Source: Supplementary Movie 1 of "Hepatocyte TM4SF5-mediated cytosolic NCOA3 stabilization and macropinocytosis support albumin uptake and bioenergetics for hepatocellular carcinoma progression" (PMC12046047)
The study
The authors ask how TM4SF5, a protein with four membrane-spanning segments, affects the shape, nutrient uptake and movement of human liver cancer cells. They compare cells lacking TM4SF5 with cells given normal or mutant TM4SF5, under different nutrient conditions.

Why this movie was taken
It follows normal (wild-type) TM4SF5 in living SNU761 cells, a human hepatocellular carcinoma line without TM4SF5 of its own. The protein is fused to mCherry, so red shows where tagged TM4SF5 is; there is no other marker and no control cell in this file. The figure legend says normal culture medium, 37 °C and 5% CO2, with stably transfected cells; the supplement says room temperature and 48 h after transfection, so these details are uncertain. Single panel, Airyscan confocal (LSM880, 63x oil objective), close view of part of a cell. Printed clock runs from 0 to 10.786 min, roughly 2 s per distinct frame if evenly spaced. Scale bar 2 µm.

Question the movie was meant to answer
Where is tagged TM4SF5 in the cell, and how, if at all, do its signal and the cell outline change over time?

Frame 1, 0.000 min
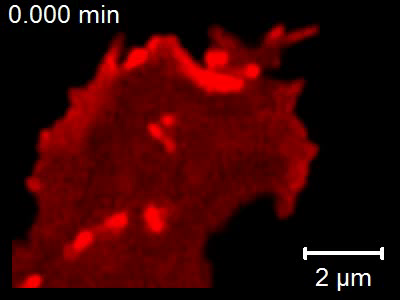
A thin, spread edge of an SNU761 liver cancer cell is carrying TM4SF5-mCherry over most of its surface, with the protein concentrated at the margin and in a few internal compartments. TM4SF5 crosses the membrane four times, so it should move only with membrane, by diffusing in the plane or riding in vesicles and tubules. In other work it associates with integrins and FAK at the plasma membrane, and it moves to lysosomes, where it takes part in arginine sensing and mTORC1 signalling. The movie asks whether these pools exchange, and whether the cell edge changes shape where the protein gathers.

At this moment the faint, even signal across the lamella probably comes from plasma membrane lying nearly flat in the optical section. The margin bears short spikes, probably actin-based filopodia or retraction fibres. TM4SF5 is strongest in a crescent lining a concave stretch of the edge, with two round bodies just outside it among fainter projections. That could be a folded ruffle, a forming macropinocytic cup, or membrane shed or left behind; one frame cannot decide. Deeper in, round and elongated structures a few tenths of a micrometre wide are probably endosomes or lysosomes, though no organelle marker confirms this.

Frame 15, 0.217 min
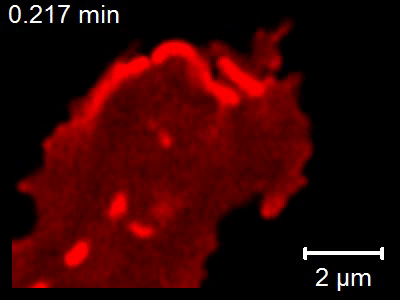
Within 13 s the cell has reorganised its upper margin into a nearly continuous TM4SF5-rich rim, probably by folding and drawing back thin membrane. The band extends along the left shoulder, where the signal had been diffuse, while spikes outside it fade. The two round bodies join into a rod attached to the neighbouring lamella, facing the original crescent across a narrow cleft. That weakens the shed-membrane reading and favours opposed walls of a ruffle or cup, though closure is not seen. Upright or doubled membrane would brighten the rim without new TM4SF5; lateral recruitment is also possible, and a membrane marker would be needed to tell them apart.

The right edge pulls in by about 0.2 µm while a spike on the left lengthens, so the margin is not simply retracting everywhere. Internal compartments shift and reshape by a few tenths of a micrometre; the central cluster dims to one main spot, by fusion or by leaving focus. None is seen reaching the rim, so vesicle delivery is unsupported so far.

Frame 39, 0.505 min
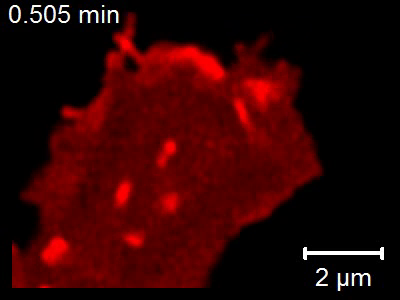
The cell is unfolding much of its TM4SF5-rich rim while spreading its right side. The left-shoulder band persists for about 11 s, then breaks up within roughly 4 s, leaving dimmer lamella and short spikes as a longer spike above it bends. This local loss, while the apical rim stays strong, argues against bleaching and favours a fold flattening or leaving focus; lateral dispersal remains possible.

The crescent splits first: its inner end detaches beside the rod, then thins into a streak as the rod loosens into a patch. The cleft now looks bridged by lamella, perhaps a collapsing or closing ruffle, but no sealed vesicle is seen.

The finger on the right flattens into the margin, and the notch beside it fills by about 0.5 µm, so the earlier pull-in was brief. Actin-driven protrusion is likely.

The central compartment stretches into two joined bodies, suggesting tubulation or early fission. Another moves about 0.5 µm toward the left edge, but none visibly delivers to the rim.

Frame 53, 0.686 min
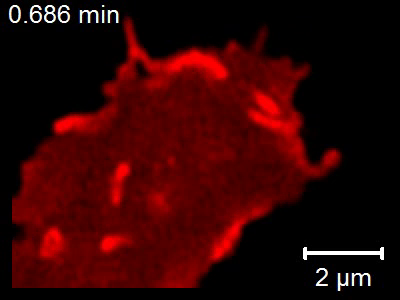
The cell is redistributing its folds: TM4SF5-rich rims strengthen at new places while the apical crescent persists. On the left shoulder a stub brightens at its tip, then inward, into a rod along the margin, probably a spike or ruffle folding down. The lamella beside it spreads about 0.5 µm. A new band builds along the lower right margin over about 11 s, with no vesicle seen arriving, so folding or lateral gathering fits better than delivery. Nearby, a corner sends out a round-tipped projection, mostly within 4 s, while the margin beside it draws back.

The streak and patch sharpen into two parallel walls, the inner one continuous with the right margin. This corrects my collapse reading: the ruffle or cleft is remodelling, and still no sealed vesicle is seen.

The central pair separates, consistent with fission, then both bodies fade, probably leaving focus. Another compartment elongates, and the lower-left one shows a dim centre, suggesting TM4SF5 in the limiting membrane of a vesicle.

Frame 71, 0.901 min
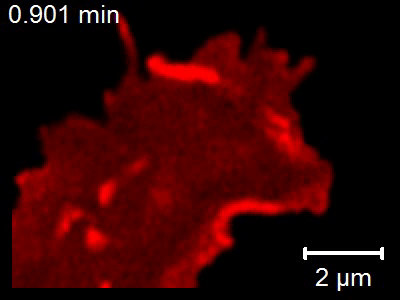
The cell is turning narrow projections into flat lamella while TM4SF5 stays concentrated along concave edges. The right projection swells and brightens at its tip, fans out within about 2 s, then widens over 8-9 s into a lobe over 1 µm across. It reaches no farther than the spike did, so this is lateral filling or unfurling, probably actin-driven. Its bright tip fades as it flattens, and so does the left-shoulder rod as lamella spreads there, supporting folded membrane over stable TM4SF5 clusters.

Beneath the lobe, the margin hollows slightly and its TM4SF5 rim grows into a continuous arc. The apical crescent straightens into a rod while dimmer lamella advances beside it. Enrichment at concave edges could reflect membrane folding or curvature preference. The paired walls nearly merge, separate again and dim, more like shifting ridges than a closing cup.

Inside, the elongated compartment stretches and pinches into two bodies, consistent with fission; the lower-left one becomes a bent tubule. None visibly reaches the rim.

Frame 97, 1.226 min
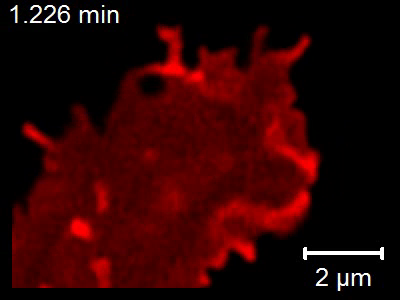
The cell is enclosing a pocket of medium at its apex. Within 6-7 s, the long spike and the outer end of the TM4SF5-rich rod meet as an arch; its arms then zip into one stalk while lamella fills in beneath, leaving a signal-free gap about 0.6 µm wide. Membrane contact or fusion could do this. Because the gap began as outside space, it is probably a hole in the sheet; uptake would require a sealed vesicle above and below, not shown here.

The right lobe pulls taut, sends out a spike, then retracts 0.3-0.4 µm as the spike disappears. Below it, dimmer lamella advances past the TM4SF5 arc and fills the notch, leaving the band inside the margin. That weakens my curvature-preference idea and favours a persistent ridge or fold. The paired walls merge into another ridge reaching the edge.

Inside, the bent tubule and its round neighbour become one compact body, by fusion or overlap. No compartment visibly delivers to the rim.

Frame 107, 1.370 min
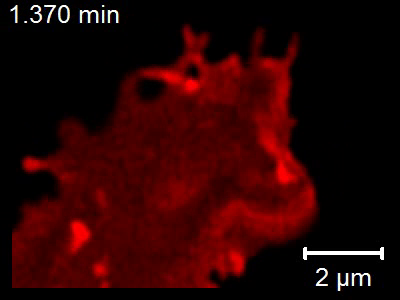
The cell is bridging its projections a second time, enclosing another small pocket of medium at the apex. The stalk leans about 0.4 µm toward the neighbouring lamella, narrows the space to a slit, then joins a corner spike within about 2 s, leaving a gap roughly 0.3 µm wide. The first gap persists. This repeat supports holes made by side-to-side membrane contact, though fusion and uptake remain unproven.

The upper right margin draws back about 0.4 µm as a TM4SF5-rich band builds along it, consistent with membrane folding during retraction. Just below, lamella fills the notch and advances past the bright end of the ridge, leaving it inside a smooth convex edge while the lower band dims. That again fits a fold overtaken by protrusion. On the left, the margin hollows by about half a micrometre beneath a bulb-tipped spike without a strong rim, so retraction alone does not guarantee enrichment.

Inside, compartments reshape or fade; none visibly reaches the new band.

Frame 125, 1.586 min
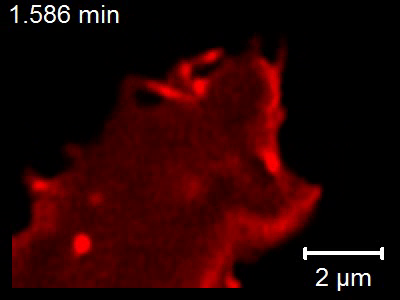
The cell is drawing its margin back while remodelling its apical folds, and the second pocket has not become a visible vesicle. Within about 4 s its bridge loosens and the gap narrows to an open cleft, so that contact was probably reversible rather than fused. The forked stalk becomes a single rod and tilts over the apex. A round TM4SF5-rich knot forms at its base, perhaps a folded corner or end-on spike; a vesicle isn't excluded. The first gap persists as a slit.

The upper right margin retreats about 0.3 µm as its band sharpens, again consistent with folding. Below, the lamella that had overrun the bright ridge withdraws, returning the ridge to a concave edge and pulling the lobe into a point. The ridge outlasting both movements supports a fairly stable fold.

On the left, lamella rises beneath the bulb-tipped spike and merges with it as the spike shortens. The lower-left compartment rounds up nearly in place, so the rim changes still have no visible vesicle source.

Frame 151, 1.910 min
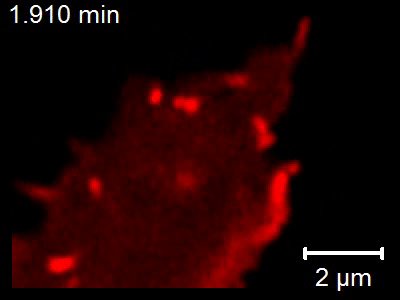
The cell is pulling its right lobe back while flattening the margin above, and at the apex it is taking a TM4SF5-rich body inward from the rim. Rods and knot first join into a T; within about 2 s its stem separates, then rounds up a few tenths of a micrometre inside. This is the first good candidate for rim-to-interior transfer, though a leftover surface ridge could look the same. The first gap also disappears, leaving a compact bright spot nearby. A sealed pocket or collapsed rim could explain that; fluid uptake remains unproven.

The upper right band dims as lamella widens and its spike lengthens about half a micrometre, consistent with unfolding. The lobe instead withdraws 0.5-0.8 µm and gains a thick, bright rim, strongest in the last 9 s, consistent with folding during retraction. The persistent ridge between them shifts toward the apex, so it is long-lived but not fixed in place.

The lower-left compartment elongates and moves about 0.7 µm, without visibly supplying these rims.

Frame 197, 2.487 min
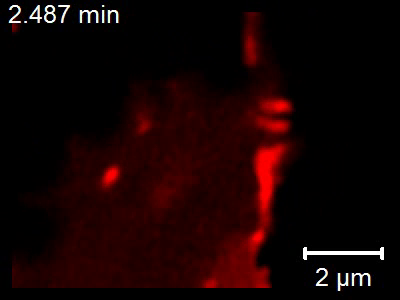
The cell is drawing its upper right lamella into a narrow stalk, whose tip now lies beyond the field, and is turning two existing TM4SF5-rich folds crosswise at its base. The sheet narrows first; then an apical band swings to the right margin, while the persistent ridge beside it shrinks to a dim spot by about 24 s. That spot then stretches out beneath the band, so by the end two short, parallel bars cross the base. Both trace back to earlier folds, probably carried and rotated as the sheet withdraws rather than newly pleated.

The lobe's thick rim sharpens into a rod for about 20 s, then widens at its upper end and thins below, where dimmer lamella advances about 0.5 µm. Redistribution within a fold fits, without visible vesicle delivery.

At the apex, the spots lengthen into rods, meet in a V at the margin, then fade. That weakens my rim-to-interior transfer reading: these were more likely surface folds.

The left compartment moves about 0.5 µm inward, while the lower-left one stretches into a tubule and slips out at the edge of the field. The flat lamella loses about a quarter of its brightness while the right-side folds stay bright. A focus shift favouring upright membrane fits; thinning or bleaching remain possible.

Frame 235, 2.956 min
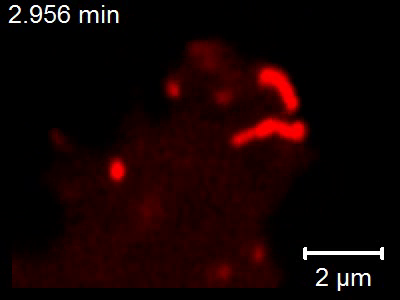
The cell is converting its two TM4SF5-rich bars into longer ridges while the stalk above settles back into lamella. The lower bar lengthens inward within about 9 s by joining a spot just inside it. The two then meet at their outer ends as a hairpin, which draws out into a zigzag and splits. One arm becomes a crescent on the upper right margin; the other, nearly 2 µm long, crosses into the cell. A surface fold fits best, though a tubular invagination is possible. The ridges outlast the sheet's re-spreading, so they do not depend on the stalk. They stay at the top of the display range while the flat lamella has sunk to about 40% of its starting brightness, as expected if they stand upright and the focus has risen off the sheet.

The lobe's thick rim instead thins and disperses as a spike and dim lamella push out about half a micrometre, again consistent with unfolding. Its loss coincides with ridge growth, but no transfer between them is visible.

The left shoulder later draws in, leaving a spike and small spots. The bright left compartment rounds up almost in place, so it isn't visibly supplying the ridges.

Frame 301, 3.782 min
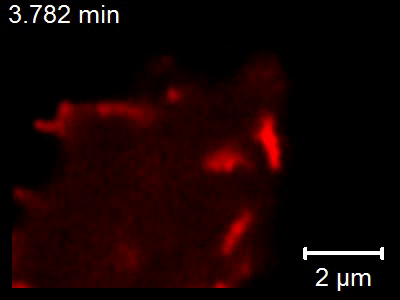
The cell is separating its two TM4SF5-rich ridges and letting lamella spread between and around them. The upper crescent first swings toward the lower ridge, meets it as a branched figure and sends out a spike, all within about 15 s. The ridges then part. Dim lamella fills in around the spike, while the outer ridge shortens, then lengthens into a rod near the right margin. The inner one shifts about half a micrometre inward, branches, and fades into a blurred patch. No ring or sealed vesicle forms, so a surface fold flattening or leaving focus fits better than uptake.

At the apex, a rim brightens briefly as an arc, then breaks up as that lobe withdraws. The left shoulder instead advances nearly 1 µm, and a thin TM4SF5 rim and a spike build there late. Rims therefore accompany advance as well as retraction.

The bright left compartment fades within about 9 s, as a transient band appears on the nearby edge. Because a blurred remnant lingers almost in place for another 10 s or so, and no path to the edge is seen, loss of focus fits better than delivery. Near the lower right margin, small spots give way to a 1 µm streak, either a tubule or another fold.

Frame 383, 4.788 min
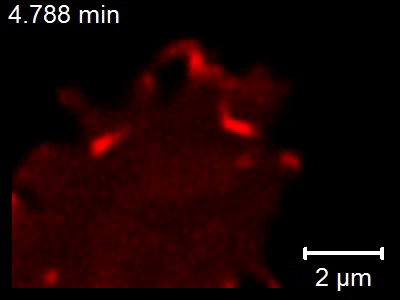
The cell is bridging its apex a third time, now on a larger scale. A bulb-tipped spike rises from the left of the apex over about 40 s, bends toward the neighbouring lobe as that lobe broadens and sends out a corner spike, and then the two meet within about 11 s. The TM4SF5-rich arch encloses a gap roughly 0.8 µm wide. Again this was outside space, so it is probably a hole in the sheet; fusion and uptake remain unproven.

The outer ridge swings crosswise and runs into a spike beyond the right margin. It then thins, parts from the now dim finger and brightens again as a bent rod inside. That continuity favours a surface fold or a spike's embedded base over a separate internal compartment. The inner ridge shrinks to a faint spot.

On the left, the shoulder rim draws in about 0.8 µm while lamella below it advances. The rim condenses to a round spot, then lengthens into a rod on the concave edge, so a round TM4SF5 spot here need not be a vesicle.

The flat lamella brightens again, by about a third over this minute. Bleaching cannot reverse, so the earlier dimming was probably mostly a change of focus or sheet height rather than lost TM4SF5.

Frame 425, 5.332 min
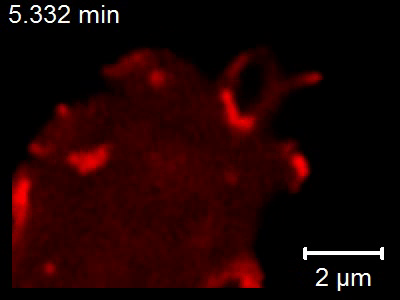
The cell is releasing its third bridge and enclosing another gap beside it. The apical arch comes apart between about 4 and 11 s, so that contact, too, was probably reversible; its left arm sinks into broadening lamella. Within another 11 s or so, dim strands surround a second opening, later about 1 µm long. The outer TM4SF5 ridge bends to line its base, which fits a surface fold around a hole; uptake remains unproven.

From that ridge's lower end, a short segment appears, stretches toward the right margin and reaches its small spots, before a bright cap forms there. This is the clearest sign yet of TM4SF5-rich membrane reaching an edge from inside, though a sliding fold fits as well as a tubule.

On the left, lamella overtakes the concave rod, leaving it inside. It condenses into a compact body, then spreads into a 1 µm patch, which argues against a stable vesicle. Farther down, the margin draws in as beads give way to a continuous rim, again consistent with folding.

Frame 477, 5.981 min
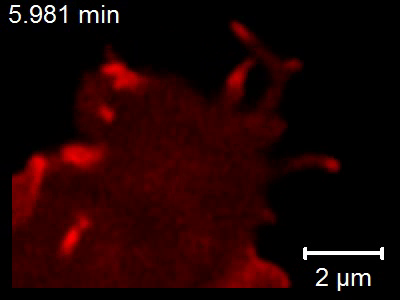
The cell is pulling back its left shoulder by about 1 µm until the edge meets the TM4SF5-rich patch that lamella had earlier overtaken. The patch compacts by about 11 s, hardly moves, then joins the marginal band. So the edge came to it, which supports a surface ridge over a vesicle delivering cargo. At the apex, a neighbouring spot stretches into a rim patch as the margin withdraws beside it, though this spot also shifts sideways. Farther left, lamella now fills in outside the shoulder rod.

The second gap opens between about 11 and 19 s, its basal fold dispersing, then an arm leans back across it. These contacts therefore look reversible rather than fused, arguing against uptake here.

The right cap narrows to a rod as its lamella withdraws, then draws out into a dimmer, bulb-tipped spike, probably actin-supported. The lower right margin advances about 0.8 µm. As it does, a faint straight strand runs inward from it for a few seconds, probably a crease in the stretching sheet, though a tubule is possible.

The lower-left spot becomes a 1 µm rod moving inward, either a tubule or a fold.

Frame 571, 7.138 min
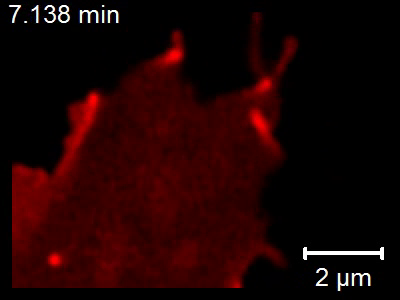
The cell is turning loose spikes and patches into TM4SF5-rich ridges along its margins. On the left, the shoulder patch merges with its neighbouring rod within about 24 s; the rod then lengthens along the edge to about 2 µm and gains a dim flap outside it, consistent with an upright fold. The apical patch gives way to two spikes, which converge into one. That spike then leans across the apical lobe and lies down along its edge over about 12 s, becoming the bright band at the far corner. Here the cell visibly makes a rim by folding a projection onto its margin.

On the right, the bulb-tipped spike disappears as a bright strand encloses a gap about 0.7 µm long, probably because that spike, too, bent back onto the margin. Within roughly 11 s the gap is gone and the strand lies inside as a ridge. So a bridge can also fill in, not only reopen as I stressed before; no sealed vesicle is seen, though trapped fluid isn't excluded.

The lower-left rod shortens and bends, then a small spot separates and vanishes, leaving one round body. That favours a tubule undergoing fission over a fold. Meanwhile the lower right lobe withdraws over 1 µm, leaving a spike.

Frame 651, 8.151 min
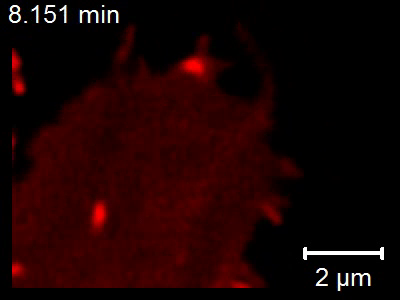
The cell is unfolding its left-shoulder ridge into flat lamella while building folds elsewhere. The TM4SF5-rich rod first narrows and pushes its tip out as a spike over about 20 s. It then breaks into a scalloped edge and disperses within another 20 s or so, as lamella spreads nearly 1 µm into the notch beside it. The brighter lamella at its base evens out too, consistent with stacked membrane flattening.

The apical corner band becomes an upright rod, then widens, dims and condenses into a compact body on the margin, probably one fold changing shape. The right ridge shrinks to a spot and disappears by about 30 s without a visible vesicle leaving. Above it, spikes on both sides curve around a notch about 1 µm wide, but it stays open. Near the lower right margin, a TM4SF5-rich rod over 1 µm long first points outward, swings upright against the edge within about 15 s, then fades, probably another spike or flap folding onto the margin and flattening.

Inside, the round body elongates and leaves the field to the left. A faint neighbour brightens and moves about 0.8 µm toward the apex, stopping well short of the rim. Bright TM4SF5 bodies also appear just beyond the left shoulder, unconnected in this plane; they may belong to a projection or another cell.

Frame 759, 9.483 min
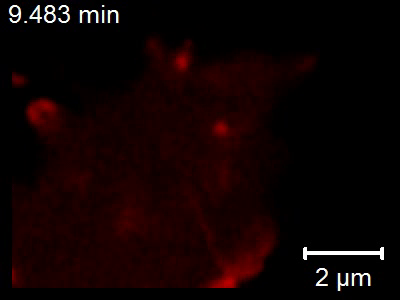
The cell is carrying a TM4SF5-rich ridge inward from its apical rim, the strongest candidate yet for rim-to-interior movement. Within 13 s the compact body stretches into a rod lining the open notch, then lamella fills the notch outside it. The rod swings round and slides inward, its centre covering about 1.8 µm by 52 s and reaching roughly 3 µm/min, so it is not merely overtaken. A faint tail links it to the apical margin for part of the way. It then shortens almost in place to a spot. A surface ridge carried by rearward flow, or a tubule pinching inward, could do this; neither is marked. A further gap at the apex closes over without a visible vesicle.

On the left shoulder, a marginal rod condenses to a bright knot, then opens into a ring about 0.8 µm wide with a dim centre. This is the best cup-like profile so far, but a curled edge would look similar and closure is unproven.

The lower right margin sends out a rounded lobe, with a thin strand running inward along almost the same line as the brief one at 5.8 min. A crease that reforms at one place fits better than a chance tubule.

The round internal body blurs and fades, probably leaving focus, while a hazier central one persists. The lamella halves in brightness and for a time the rims dim too; since earlier dimming reversed, focus drift is likelier than bleaching, and it limits brightness comparisons.

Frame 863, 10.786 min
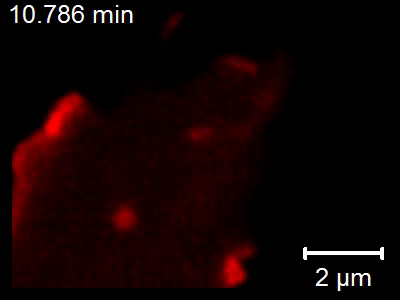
The cell is flattening its ring-shaped fold into a TM4SF5-rich rim, the last of many such rearrangements. The ring loses its dim centre within 13 s and becomes a knot, then a marginal rod. A spike settles onto the edge above and merges, extending the band to about 2 µm by 65 s. No vesicle is seen leaving inward, so a curled edge fits better than a closing cup. Below, lamella fills the notch and the band shortens, consistent with unfolding.

The upper right sheet narrows into a stalk that sends out two spikes, then shortens. The lower right lobe withdraws 0.7-0.8 µm and brightens. Its inward strand first straightens and lengthens to about 4 µm, then vanishes within about 13 s, resembling a tensed crease, though a tubule remains possible.

The hazy central compartment sharpens within about half a micrometre of where it had lingered, as returning focus would do. It lies over 1 µm from the round body that faded earlier and now cannot be followed, so the two should not be equated. The inward-moving ridge flickers near its stopping point, so its identity stays open. Overall, bright TM4SF5 tracks membrane folding; true enrichment and endocytosis remain unproven.

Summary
This SNU761 cell edge repeatedly folds, bridges and re-spreads a thin lamella within seconds to tens of seconds, yet its visible area stays between about 28 and 34 µm², so there is little net spreading. TM4SF5-mCherry travels with the membrane, as expected of a four-pass protein, so remodelling alone can change where it looks concentrated. At 0 min it covers the lamella faintly, with bright rims, spikes and internal compartments. Early on, rims form and disperse as the margin folds and spreads. Projections enclose gaps near 1.2, 1.4, 4.8 and 5.0 min; several reopen, while others around 7 and 9 min fill in. By 2.5 min the right side carries a thick rim and two short bars, both derived from earlier folds, which lengthen into ridges by 3 min. From 6 to 8 min the left shoulder gathers TM4SF5 into a ridge, then unfolds it, and near 7 min an apical spike lies down to become a rim. Between 8.2 and 9.5 min an apical ridge shifts about 1.8 µm inward. The flat lamella falls to about 40% of its starting brightness by 3-4 min, recovers to about 65% by 7 min and ends near 25%. Bleaching alone cannot do that; focus drift or changing sheet height probably dominates. Actin probably drives these movements, but it was not labelled.

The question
The movie answers this partly. It clearly shows that tagged TM4SF5 occupies the lamella, margin, spikes and internal bodies (0.000 and 1.226 min), and that its bright areas and the outline change continually (2.487, 5.981 and 10.786 min). Individual rims brighten during some retractions and fade during some spreading, but this is not the rule along the whole edge: over 9-18 s, advancing stretches brighten slightly more often than retracting ones, and the relation is weak. Spikes folding down onto the margin may contribute. Brightness may reflect stacked membrane rather than more TM4SF5 per area, and the brightest folds often reach the display limit. Organelle identity, exchange between surface and interior, and endocytosis remain unresolved: no vesicle is clearly followed from rim to interior or back. Without a matched cell lacking TM4SF5, the movie cannot show that TM4SF5 causes this motility. The companion movies do not fill that gap: they use Huh7 cells, an AKT-PH reporter and serum-free medium.

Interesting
First, projections repeatedly meet and enclose medium (1.226, 1.370, 4.788 min). They could be reversible contacts or unsuccessful macropinocytic cups; in macrophages most macropinosomes form when ruffles collide with nearby membrane, and with PI3K inhibited, even spherical ones collapse back unsealed (PMC8355319). I am confident of the gaps, much less of their function. Fluorescent dextran with fast volumetric imaging and a membrane marker would distinguish holes from uptake.

Second, one apical ridge moves inward (8.151–9.483 min), at up to about 3 µm/min, then flickers near its stopping point. It could be a surface fold carried by rearward actin flow, or an internalising tubule. Confidence in the movement is good, in its identity low. An actin marker and surface labelling with an extracellular quencher would test this.

Third, a bright ridge on the right is overtaken by lamella, then re-exposed as the edge withdraws (1.226–1.586 min). This suggests a fold that outlasts edge movement, perhaps held by adhesions or cortical actin; I am moderately confident. Ratio imaging against a neutral membrane marker would test for true TM4SF5 enrichment; paxillin labelling and matched cells expressing only that marker would test anchorage and any need for TM4SF5.

